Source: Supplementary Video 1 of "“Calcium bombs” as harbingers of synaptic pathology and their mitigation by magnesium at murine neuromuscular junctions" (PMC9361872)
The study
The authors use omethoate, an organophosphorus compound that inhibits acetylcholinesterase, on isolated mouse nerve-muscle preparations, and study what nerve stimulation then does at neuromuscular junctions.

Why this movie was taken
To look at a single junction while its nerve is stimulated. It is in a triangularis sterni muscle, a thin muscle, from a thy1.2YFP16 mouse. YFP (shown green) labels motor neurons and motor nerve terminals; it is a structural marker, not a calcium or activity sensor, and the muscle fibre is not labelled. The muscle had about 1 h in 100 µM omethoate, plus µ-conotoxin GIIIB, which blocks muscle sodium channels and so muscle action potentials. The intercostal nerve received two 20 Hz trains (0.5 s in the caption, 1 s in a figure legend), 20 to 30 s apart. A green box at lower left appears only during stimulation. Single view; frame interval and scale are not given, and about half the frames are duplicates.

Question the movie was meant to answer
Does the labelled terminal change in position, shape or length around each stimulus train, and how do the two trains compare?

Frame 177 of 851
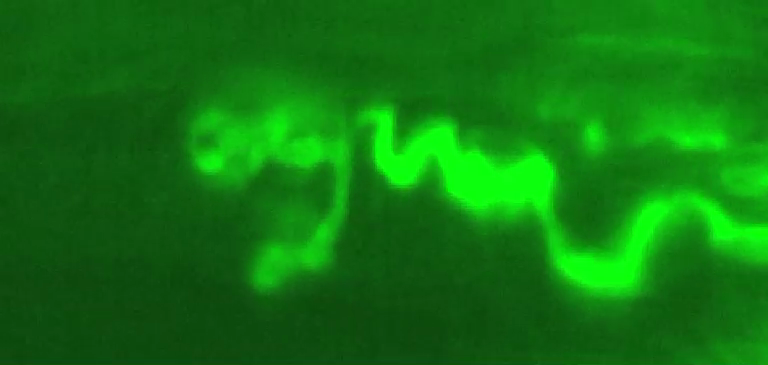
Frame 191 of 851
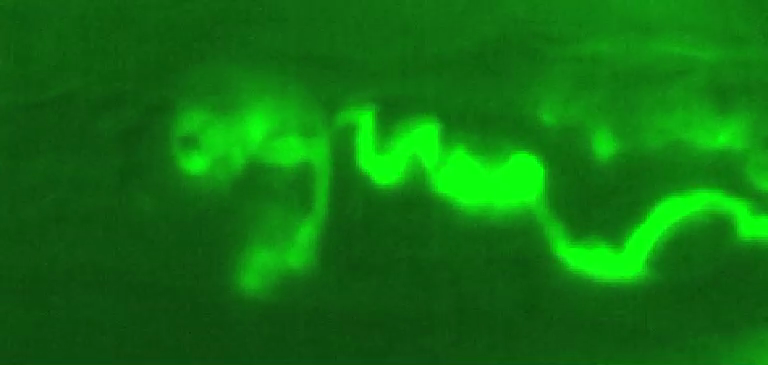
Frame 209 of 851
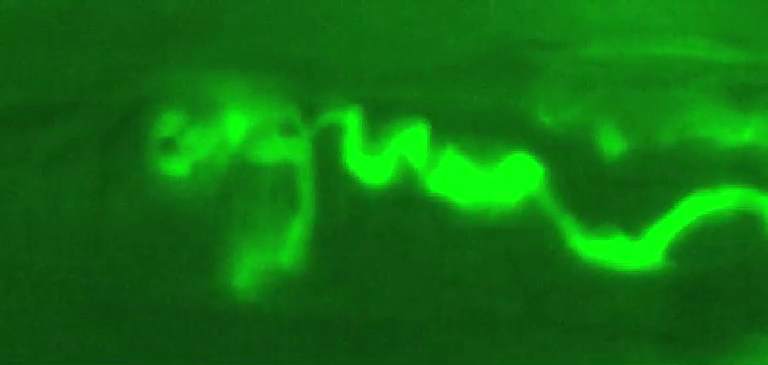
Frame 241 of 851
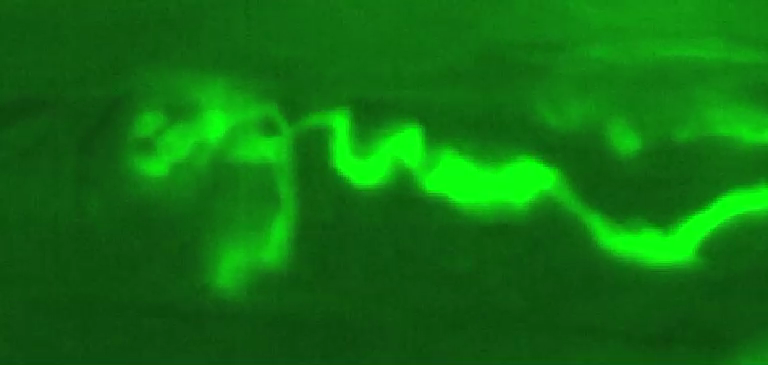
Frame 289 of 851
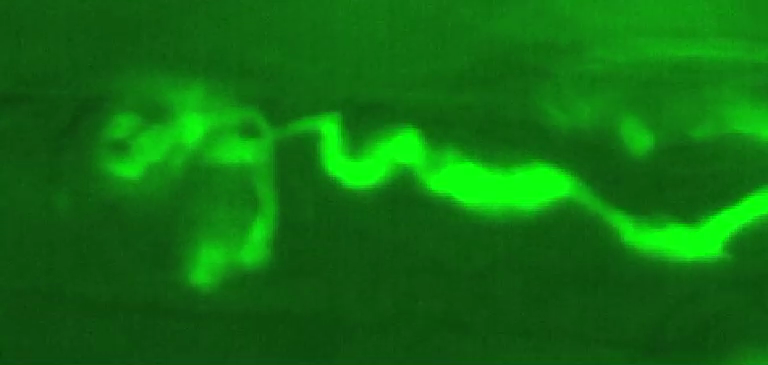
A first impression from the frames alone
Recovery is staggered: the axon region re-extends first and the terminal last. Seen: after the first train, half of the lost length returns by about frame 213 along the axon but only between about frames 305 and 393 at the terminal, which still creeps when the second train begins. Established from the same study's foot-muscle recording: calcium falls first away from endplates and lingers at them. Inference: an initially broad contraction shrinks to a persistent one at the endplate, held by lingering acetylcholine, open receptors and raised calcium. The axon is a loose strain gauge because it has slack, so its faster recovery may partly be unfolding.

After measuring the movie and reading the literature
Nerve ending stays squeezed after its axon re-extends
At the one junction filmed, after the first of two bursts of nerve stimulation with acetylcholine breakdown blocked, the part of the picture carrying the incoming axon regained its length within a few seconds while the nerve ending stayed short several times longer; why is untested.

The deciding tests, sarcomere length with calcium in one fibre, receptor block during the tail, and active cholinesterase, cannot be run on this movie. What follows is a timing result from one junction, in the one of two trains that left an aftercontraction. Its cause is untested.

A motor nerve ending is carried by the muscle beneath it, so its shape can report contraction. After the first train, the axon side regained half its lost length by frames 213-251. The branch cluster had regained 3% at frame 241 and 24% at 393, and reached half at 525, or 425 against its final length; the arm at 481, or 445. Thresholded cluster edges gave similar late times at three of three thresholds, though with one tracked landmark. The order holds under either reference; the first reader's terminal times were somewhat early.

The muscle evidence is mixed. Unlabelled texture below the axon recovered on the axon's schedule. Texture spanning the terminal recovered later, but only by about frames 241-305, well before the terminal itself. So most of the terminal's long tail either lies in muscle too close beneath it to measure, or is partly a property of the nerve ending. Some texture tracks closed poorly.

One transverse measure widened and slimmed slowly, as expected of contracting muscle; another was not monotonic. The arm shortened further as the axon re-extended, with a minimum near frame 219. The cluster hardly did, and the arm rotates, so this is suggestive only.

After the second train both regions were close to their pre-train lengths by frame 653. This argues against a permanently sluggish terminal and against blur. But that contraction was smaller, focus jumped, and the terminal went on lengthening a little afterwards.

Foot-muscle calcium shows the same order: half decay at frames 54-62 in five of five regions away from endplates, and at 93 and 118 in two of two endplates. Video 5 leaves one bright endplate. Yet calcium halves there in about a second, and the length tail lasts several seconds. Lingering transmitter, open receptors and calcium remain inferred. Bungarotoxin abolished whole-muscle responses in the paper, but was not applied in the tail.

The source plots one combined tip-to-axon length. Its kymograph contains the stagger, and the text read does not separate the regions. Local endplate contracture under anticholinesterases is long known; the 1993 diaphragm paper could not be opened. This is a modest new measurement of a known phenomenon, best explained by a shrinking contracture but with axon slack a serious contributor.

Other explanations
(1) Axon slack plus terminal-specific lag, with muscle relaxing nearly uniformly: about 20%. For: axon visibly folds; texture around the terminal recovers by frames 241-305. Against: texture below the axon follows the axon; texture was not measurable directly under the terminal. (2) Passive slow recoil of the terminal or endplate after a large deformation: about 8%. For: the tail followed the larger contraction only. Against: prompt recovery after train 2, from a smaller deformation. (3) Tilt, rotation or focus: about 6%. For: terminal defocused and rolled until about frame 500; arm changes direction; one transverse measure is non-monotonic. Against: 3 of 3 edge thresholds agree; train 2's stronger blur did not hold the length short. (4) Tracking or codec artefact: about 1% for the ordering, higher for the exact arm length; the tail is stepwise. (5) Hidden cut: figure labels frame 600 as 12 s while text says trains were 20 s (legend 30 s) apart. No large jump was found between frames 217 and 599. It would alter durations, not order.

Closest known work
Nearest opened: PMC9361872, the source, same movie: prolonged local contracture and endplate-persistent calcium. Left as new: separate recovery times for terminal and axon regions, and the arm's further shortening. PMC9826304 (passages opened; donepezil, same group): slowly relaxing contractions localised to junctions and endplate calcium outlasting stimulation; no regional length seen in the passages read. PMC2175761, Hong and Chang 1993, local endplate contracture in anticholinesterase-treated mouse diaphragm: attempted, not in open collection, so known by title only and could contain regional timing. Burd & Ferry 1987, Ferry & Cullen 1991: cited in the opened papers, not opened. PMC3440564: search hit, not opened. Searches in checks showed no title on terminal-versus-axon recovery.

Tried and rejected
Axon-corner edge by fixed window failed (edge numbers discarded). Left-edge-to-arm extent unstable at threshold 120. Optical-flow affine strain gave no output and was not rerun. Video 5 colour values are from a clipped lookup table, used only by eye. Video 3 endplate and several away regions clip at 255, and regions were fixed while tissue moved; only late order is used. No rate constants fitted, because the tail is stepwise.

